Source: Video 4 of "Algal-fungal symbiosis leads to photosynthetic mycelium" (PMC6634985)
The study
The authors grow the marine alga Nannochloropsis oceanica (strain CCMP1779, "Noc") together with the soil fungus Mortierella elongata (strain AG77, cleared of its endosymbiotic bacterium). They use microscopy and isotope tracers to study how the two partners interact.

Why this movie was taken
It belongs to the long-term co-culture experiments. Alga-fungus aggregates from 35-day flask co-cultures were moved to glass-bottomed dishes with semisolid f/2 medium (10% PDB, 0.25% low-gelling agarose) and filmed on an inverted DIC/time-lapse microscope (Leica DMi8). It is a single transmitted-light colour view with no fluorescent marker; algae are recognised by their own green pigment (cells about 2-3 µm) and the fungus grows as hyphae. Opening text reads "AG77 & Noc" and "every 10 min for 6 days"; an arrow label marks the small group of algal cells and the hypha to follow. No scale bar or running clock is visible in the two frames checked, and frames are repeated in the file.

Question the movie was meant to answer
What happens over days to the marked algal cells and to the hypha at that place?

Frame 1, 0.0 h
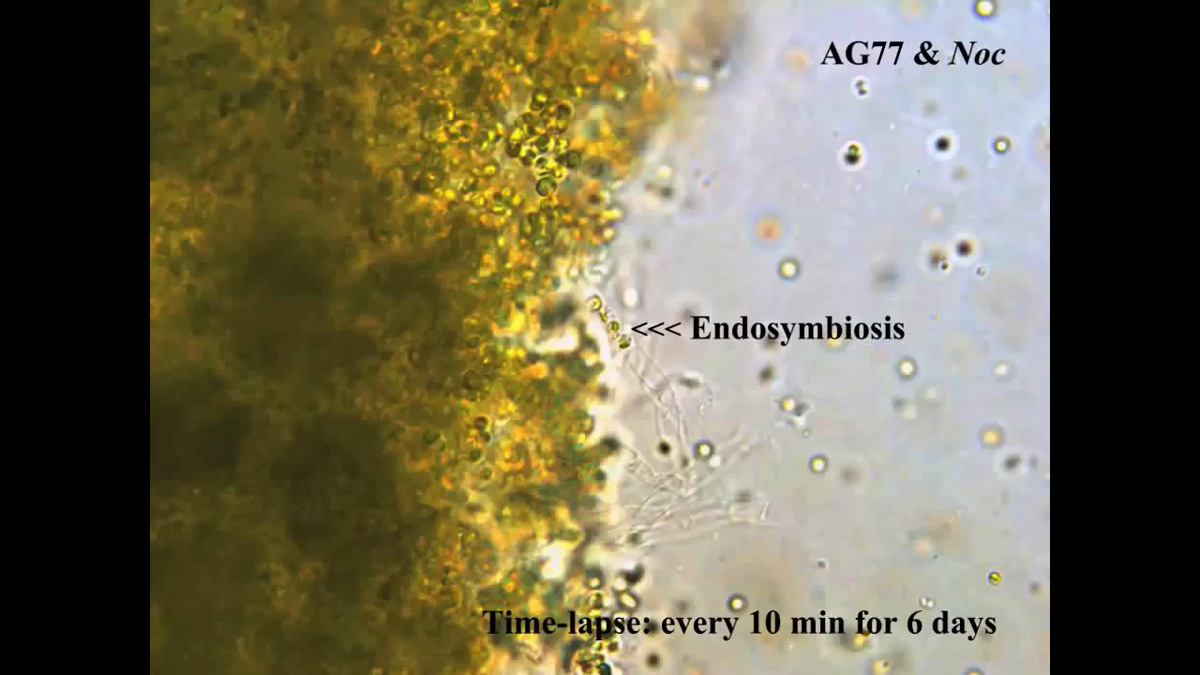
This is a partnership between a photosynthetic alga and a filamentous fungus, filmed after 35 days of shared culture. *Nannochloropsis* is a walled, single-celled alga that normally lives free, fixing carbon in its chloroplast and multiplying by division. *Mortierella* is a heterotroph whose largely undivided hyphae extend at their tips and carry cytoplasm along a common tube. Isotope work on this pair shows carbon and nitrogen passing between them, although the PDB in this gel also feeds the fungus directly. The movie asks whether algae at one marked hypha persist, multiply or die, and whether that hypha stays alive around them.

At the start, algae and fungus form an aggregate too dense to resolve inside, with packed, pigmented algal cells distinguishable near its margin. Thin, transparent, branching hyphae reach from that margin into the gel. At the arrow, about three or four algal cells sit in single file, in line with a hypha, and their retained pigment suggests intact chloroplasts. The file fits cells confined in a tube, as the authors' "endosymbiosis" label proposes, but one transmitted-light view cannot exclude algae stuck to the hyphal surface. Algal cells scattered singly or in pairs through the surrounding gel offer a free-living comparison.

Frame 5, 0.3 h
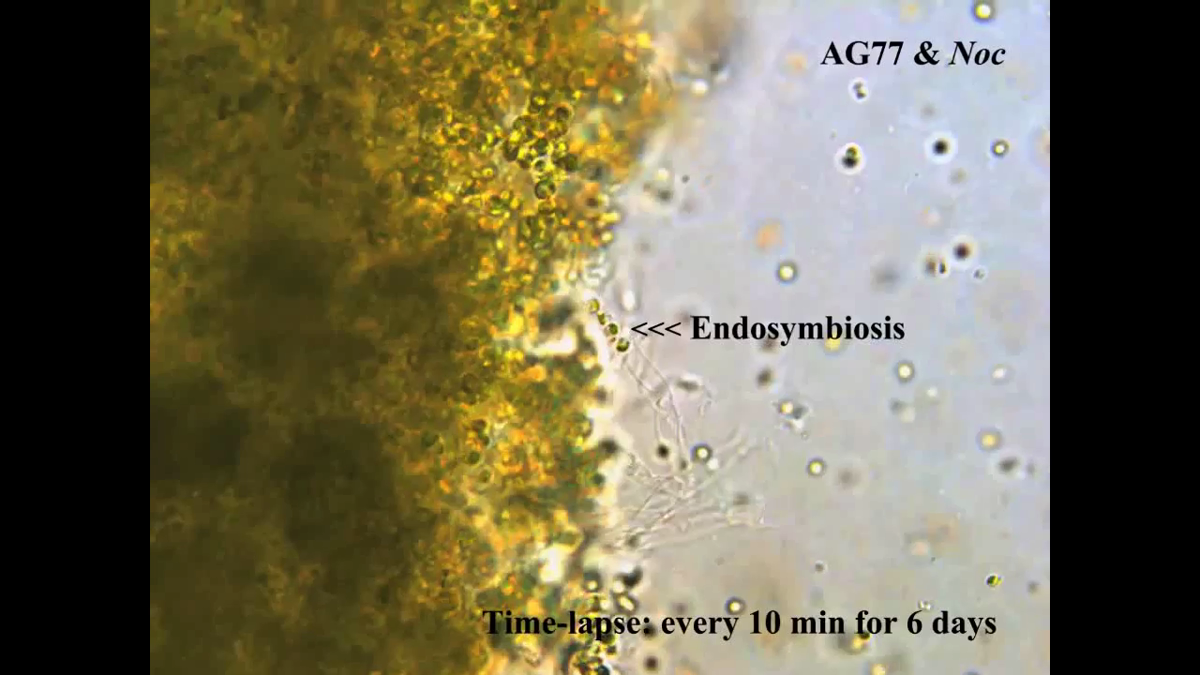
The partnership is essentially unchanged over this short interval. The marked algae keep their number, single-file order and pigment, and they shift only in step with the free cells in the gel, so this is drift rather than transport along the hypha. Their slightly darker look comes with a small focus change that affects other algae too, so it is not evidence of more chlorophyll.

The lack of algal division is expected, since *Nannochloropsis* typically needs most of a day or longer to double. The stillness of the fungus says more: well-fed *Mortierella* tips can advance many micrometres in this time, yet the hyphae beside the aggregate neither lengthen nor branch visibly. They are probably older hyphae that are resting or growing slowly after the long co-culture, although repeated frames could make the true interval shorter. Nothing here settles whether the algae lie inside the hypha or on it.

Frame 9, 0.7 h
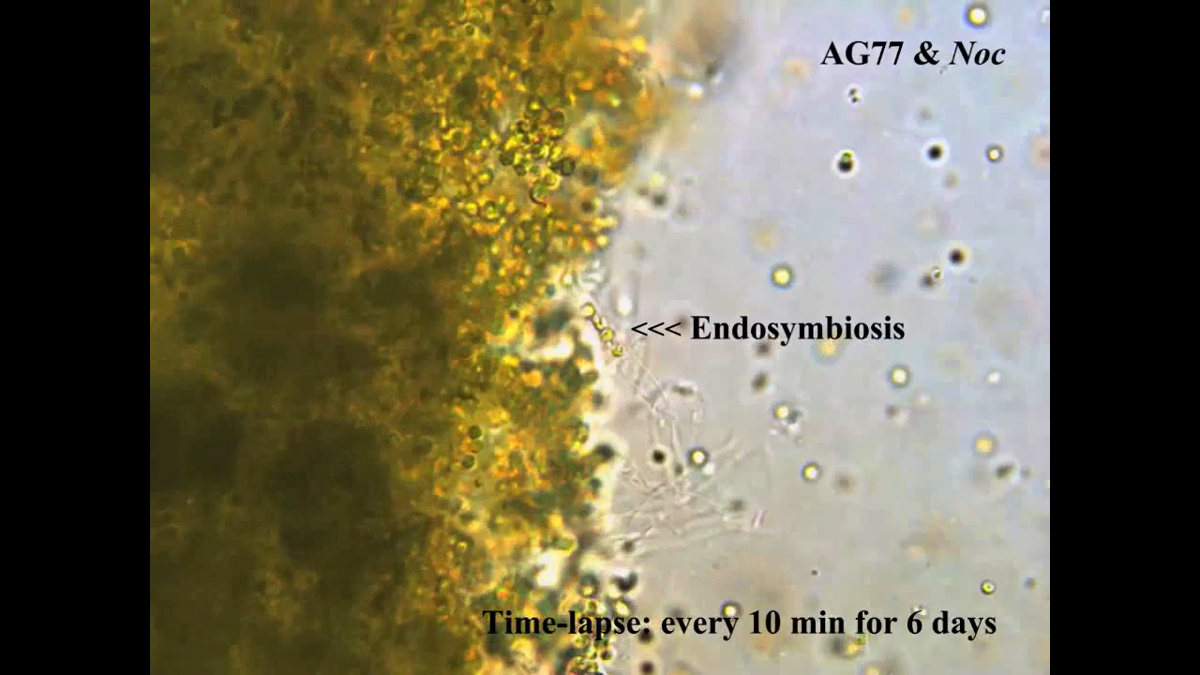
The partnership is still in a quiet phase, with neither partner measurably growing. The marked row now resolves more clearly as about four algae. Their order and spacing hold while the whole field drifts slightly, so something is keeping them together. A surrounding hyphal tube would do this, but so would sticking to the hypha's surface or being held by the gel. The gel alone also holds the free algae in place, so stillness is weak evidence for enclosure.

The marked algae look paler than before, but a free alga out in the gel brightens in the same way, so this is refocusing rather than pigment loss or digestion by the fungus. They still carry pigment, with no sign of bursting or division. The hyphae beyond them keep the same branches and reach, which fits slow or resting growth. Whether these hyphae are alive is not yet shown, since no moving cytoplasm or tip advance can be made out.

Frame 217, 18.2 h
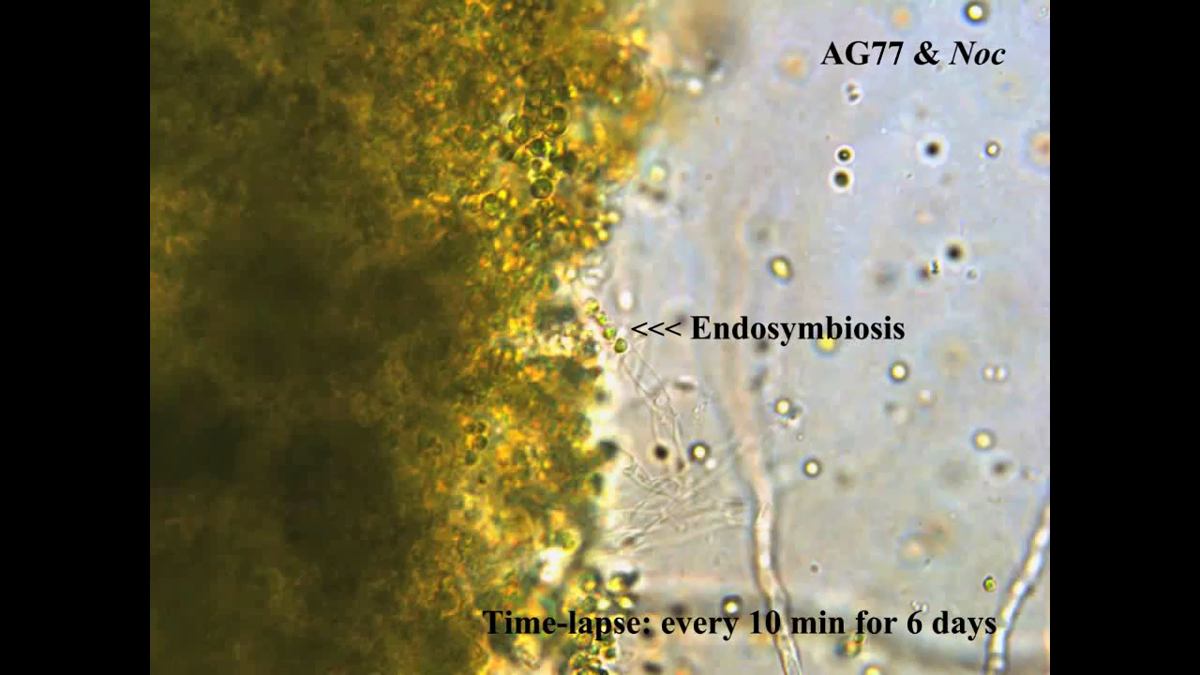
The fungus is now clearly growing, but through new hyphae rather than those at the arrow. From about 15.4 h broad, bright hyphae enter from beyond the view and cross gel that had held only scattered algae. One tip covers roughly fourteen algal diameters in an hour, perhaps 35 µm, while neighbouring algae keep their places, so this is tip growth, not drift. Turgor and wall-building vesicles delivered to the tip probably drive it, fed by the PDB, algal carbon or both. From about 17.5 h this hypha also puts out a faint side branch, toward a free alga.

Free algae divide or release daughters. Near 14 h a dark, stacked body parts into two separate cells, and between 15.4 and 15.7 h a round alga becomes two-lobed. Such sudden steps fit daughters leaving a shared mother wall, which *N. oceanica* sheds after division (PMC11211512), although a tipping pair could look similar.

The fine hyphae beside the marked row have barely changed in 18 h and look nearly empty. The marked algae remain about four, pigmented and in file, with no clear division.

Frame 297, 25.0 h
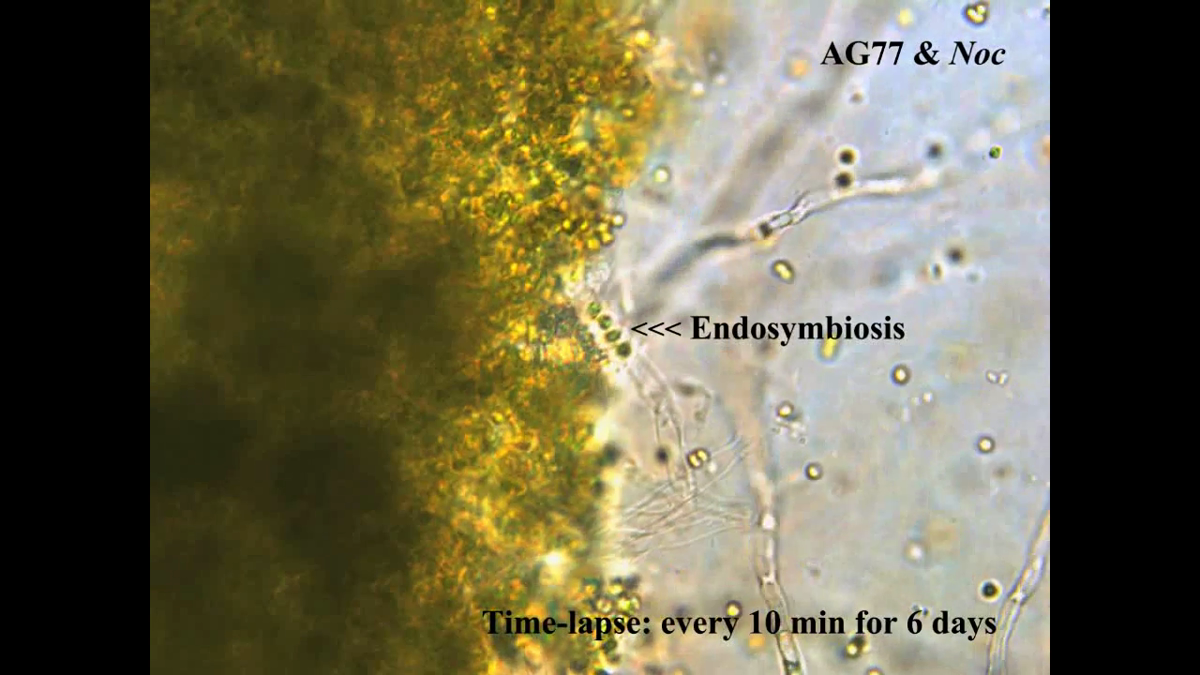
The fungus is now sending a burst of new hyphae out of the aggregate right beside the marked algae. Three emerge by about 19 h, and by 20.5 h one tip has advanced roughly twenty algal diameters, perhaps 50 µm. By 21.6 h it has left the view, so later tip growth cannot be judged here. Behind it, clear compartments change shape and position, probably vacuoles and cytoplasm rearranging in a living tube. The bases blur at the margin, so a link to the hypha at the arrow is unproven. The side branch of the earlier broad hypha reaches close to its free alga by about 21 h and stops there.

The four marked algae look rounder and more strongly pigmented, which fits survival and perhaps growth, although focus contributes; none has clearly divided. In a free alga below them, round until about 21 h, a dark cleft appears across the cell from about 22.3 h and sharpens by 23.5 h inside one outline. This is good evidence of cleavage before daughters separate. The new hypha passes against one of two free algae without visibly moving or engulfing it, so contact alone does not bring rapid uptake.

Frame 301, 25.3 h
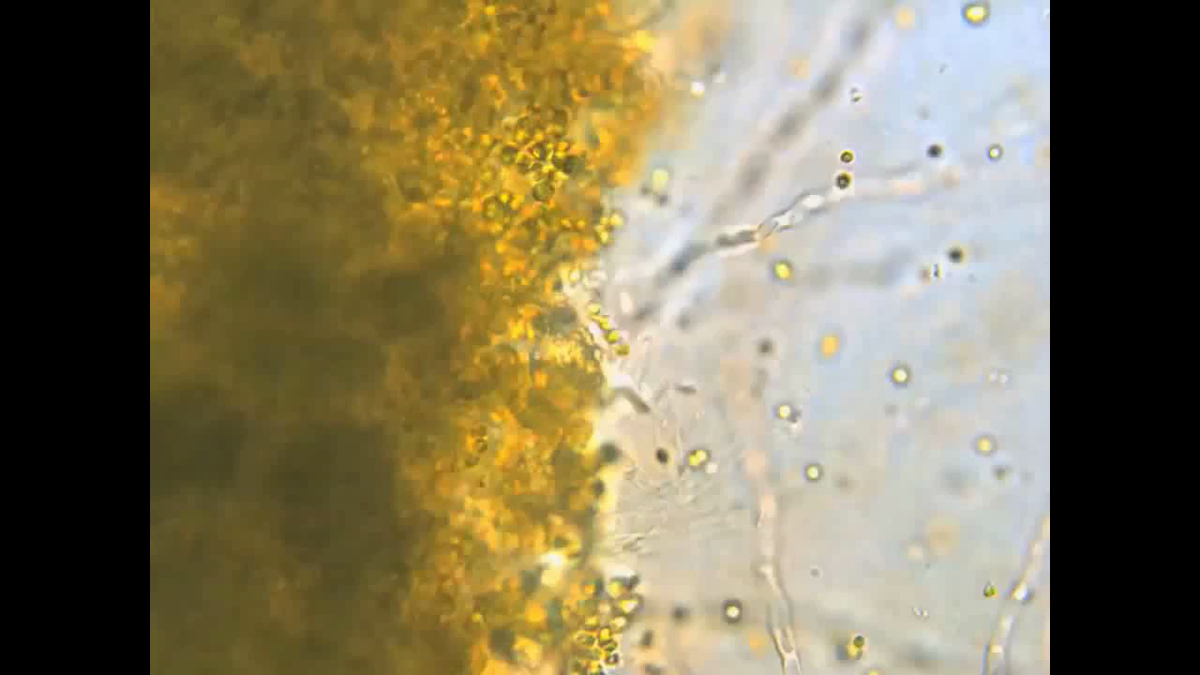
The fungus sends out another hypha, now just below the marked row. A short, dark, curved hypha about three algal diameters long projects from the aggregate margin into gel that held no such structure at 25.0 h. Its well-defined leading end and clear path suggest tip growth. The record also jumps in focus and colour balance here, so the true interval may exceed the nominal 20 minutes, and refocusing may have exposed part of the hypha.

The four marked algae keep their order and spacing. They look yellower and smaller, but free algae and the aggregate shift the same way, so this is not evidence of chlorophyll loss or digestion.

The hypha that passed the two free algae keeps its path, and those algae hold their positions. The clear compartments near its base look differently arranged, probably because vacuoles and cytoplasm are moving in a living tube, though refocusing could contribute.

Several free algae that looked double or elongated now look single and round, so outline alone is a poor test of division. The doublet below the marked row stays two-lobed through the refocus, making it a stronger candidate.

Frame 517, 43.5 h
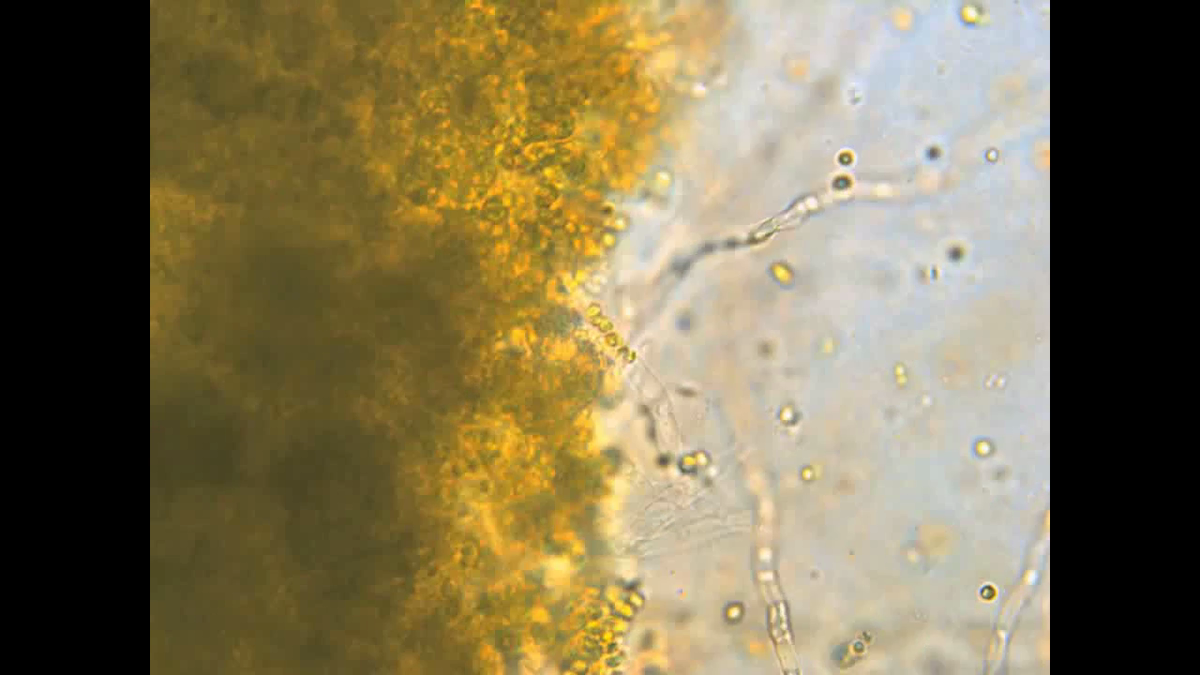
The fungus and the algae both grow in this interval. The new hypha below the marked row extends to a dark free body by about 25.8 h and passes beneath the neighbouring algal doublet by about 26.3 h. It then stops just beyond, having advanced at up to roughly 30 µm per hour. Neither alga is visibly engulfed or displaced at once.

The marked row enlarges. Its outermost cell shows two lobes from about 27 to 30 h and they stay distinct. A neighbour broadens into two lobes by about 38 h, giving roughly five or six units where there were four. Division is the likely cause, though a tilted or overlapping cell could contribute. Free algae divide as well: one well out in the gel goes from single to double by about 35 h, and the alga at the tip of the stalled side branch doubles by about 36 h. Dividing therefore neither depends on contact with the marked hypha nor stops beside a fungal tip.

Paired walls have stood in line with the row's outer end since the start, little more than one algal diameter apart, so a tube there is wide enough for the algae. That favours enclosure without excluding attachment. The broad hyphae keep their paths while their contents become more beaded, probably through vacuolation.

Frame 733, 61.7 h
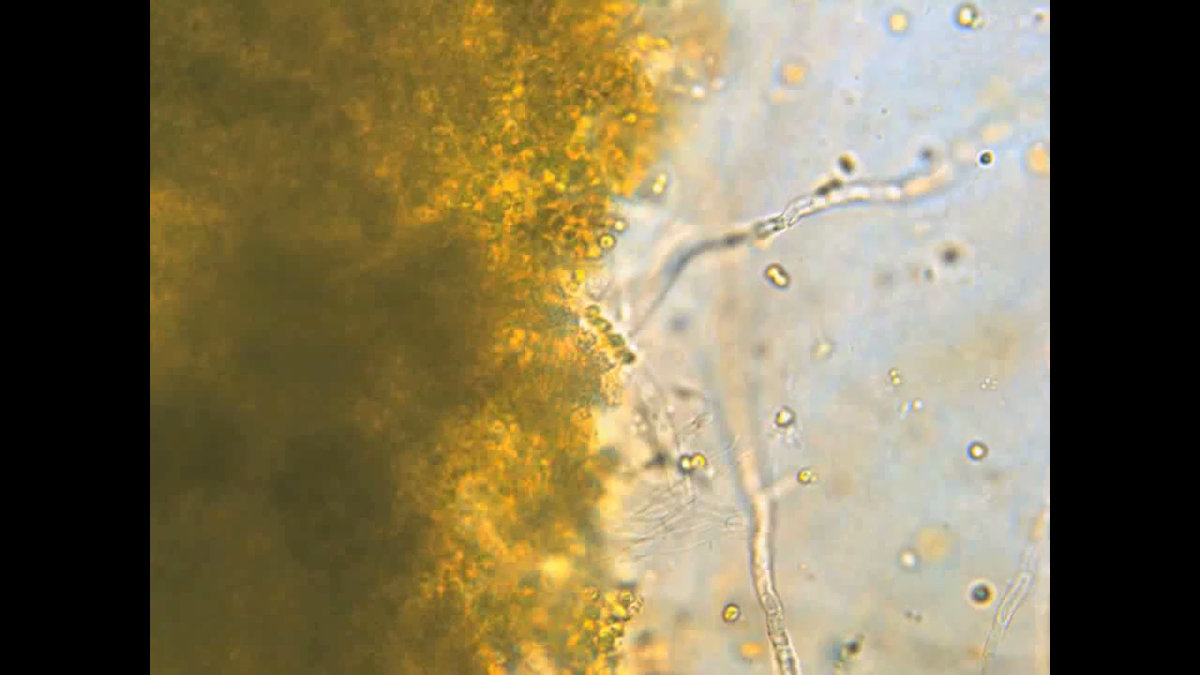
The fungus makes one more short hypha near the row while algae keep dividing. A fine hypha leaves the aggregate margin by about 44.0 h, passes the dark body beside the algal doublet, and stops beyond it by about 45.5 h, some eight algal diameters out. By 47.6 h its base has faded, and by 61.7 h the outer part is faint too, probably as cytoplasm withdraws, with refocusing contributing. The fungus at this margin is therefore still active, although the hypha holding the row adds nothing. The older side branch keeps its place beside its alga, which stays pigmented with no visible uptake.

An alga lying against the upper hypha, touched by it since about 20 h, changes from one round cell to two between 45.5 and 46.3 h. This sudden step fits daughters parting and shows that fungal contact did not prevent division. A more distant doublet becomes a group of about three or four. An elongated alga shows a clearer waist by 61.7 h, but it was already two-lobed, so this may be focus.

The marked algae stay pigmented in a file of about five or six, with overlapping outlines. Beaded contents in the broad hyphae give way to smoother, clearer lumens, probably through vacuole fusion or cytoplasm withdrawal.

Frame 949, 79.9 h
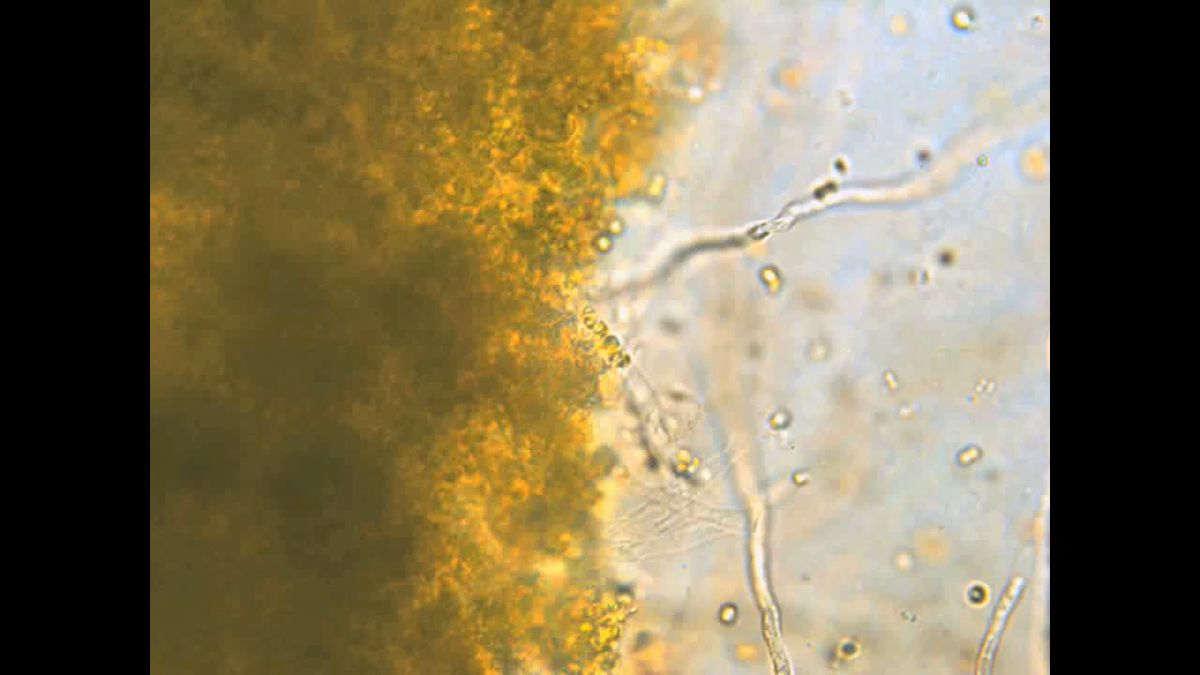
The algae keep dividing while the fungus adds little length. The doublet below the marked row gains a third lobe by about 74 h and reaches three or four units by 79.9 h, probably a second round of division with daughters held together by the gel. A single alga far out in the gel stays round until about 76.6 h and is two-lobed by 77.1 h, probably daughters parting within one mother wall, though a tipping pair could look similar.

The marked row stays pigmented and in file, with rounder, more separate outlines of about five or six cells. It has lasted more than three days without visible digestion. A fine hypha leads from its outer end toward the dividing cluster, consistent with a shared tube, but enclosure remains unproven.

The side branch beside the free alga stays stalled. Fine filaments below the cluster look more numerous, perhaps slow branching or refocusing. In a distant hypha, bright contents end bluntly while faint empty walls continue beyond, possibly cytoplasm sealed off by a septum. Its brightness rises in one step near 66 h together with a focus change, so the step itself need not be new cytoplasm.

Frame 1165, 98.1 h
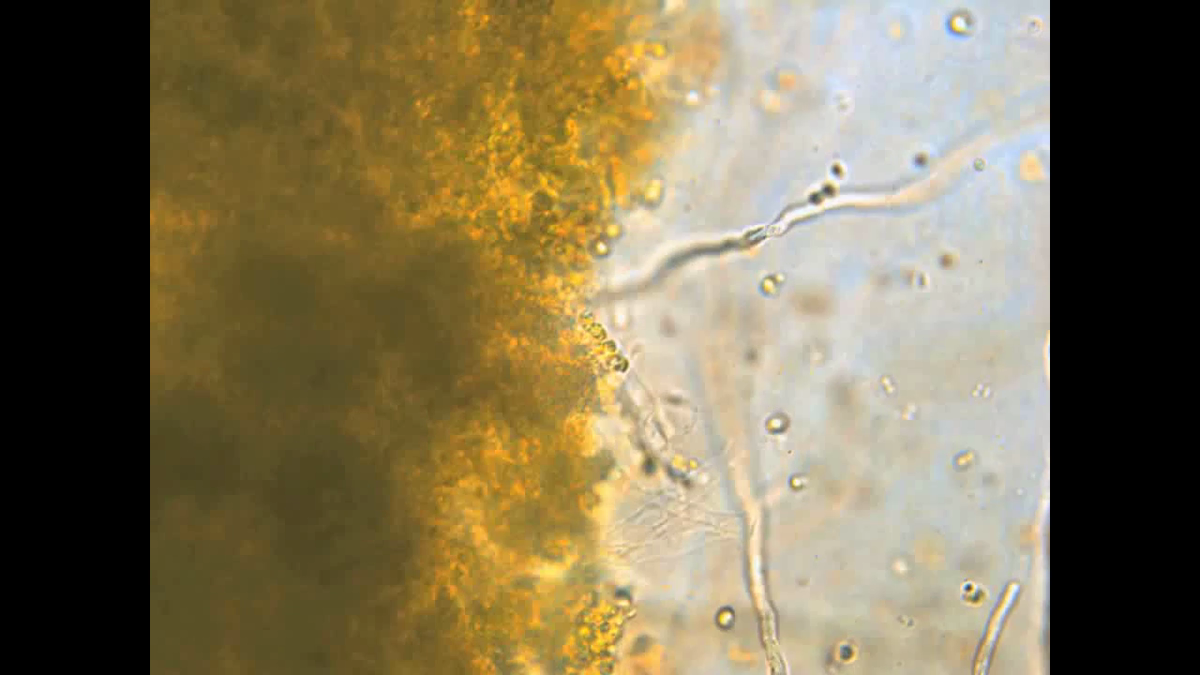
Algal division now dominates, and it runs on each cell's own schedule. An alga far out in the gel, near the blunt-ended hypha, stays large and round to about 90.8 h, is double by 91.1 h and forms a group of about three by 98.1 h. One round outline giving several lobes so quickly suggests that daughters had already formed inside the mother wall and then separated. One of them stands clear of the others, which focus alone would not easily produce. Nearer the broad upper hypha, an elongated pair gains a third lobe by about 92 h. The pair touching that hypha remains a pair; its two lobes merely look more separate by 95 h, so it adds no new division here.

The marked algae remain pigmented, in a tight file of about five or six, with no sure new division or visible breakdown after four days. The cluster below them spreads slightly, probably as its daughters shift.

The fungus adds no clear length. Its broad hyphae and the blunt-ended one look smoother inside, consistent with vacuole fusion or cytoplasm loss, though focus contributes.

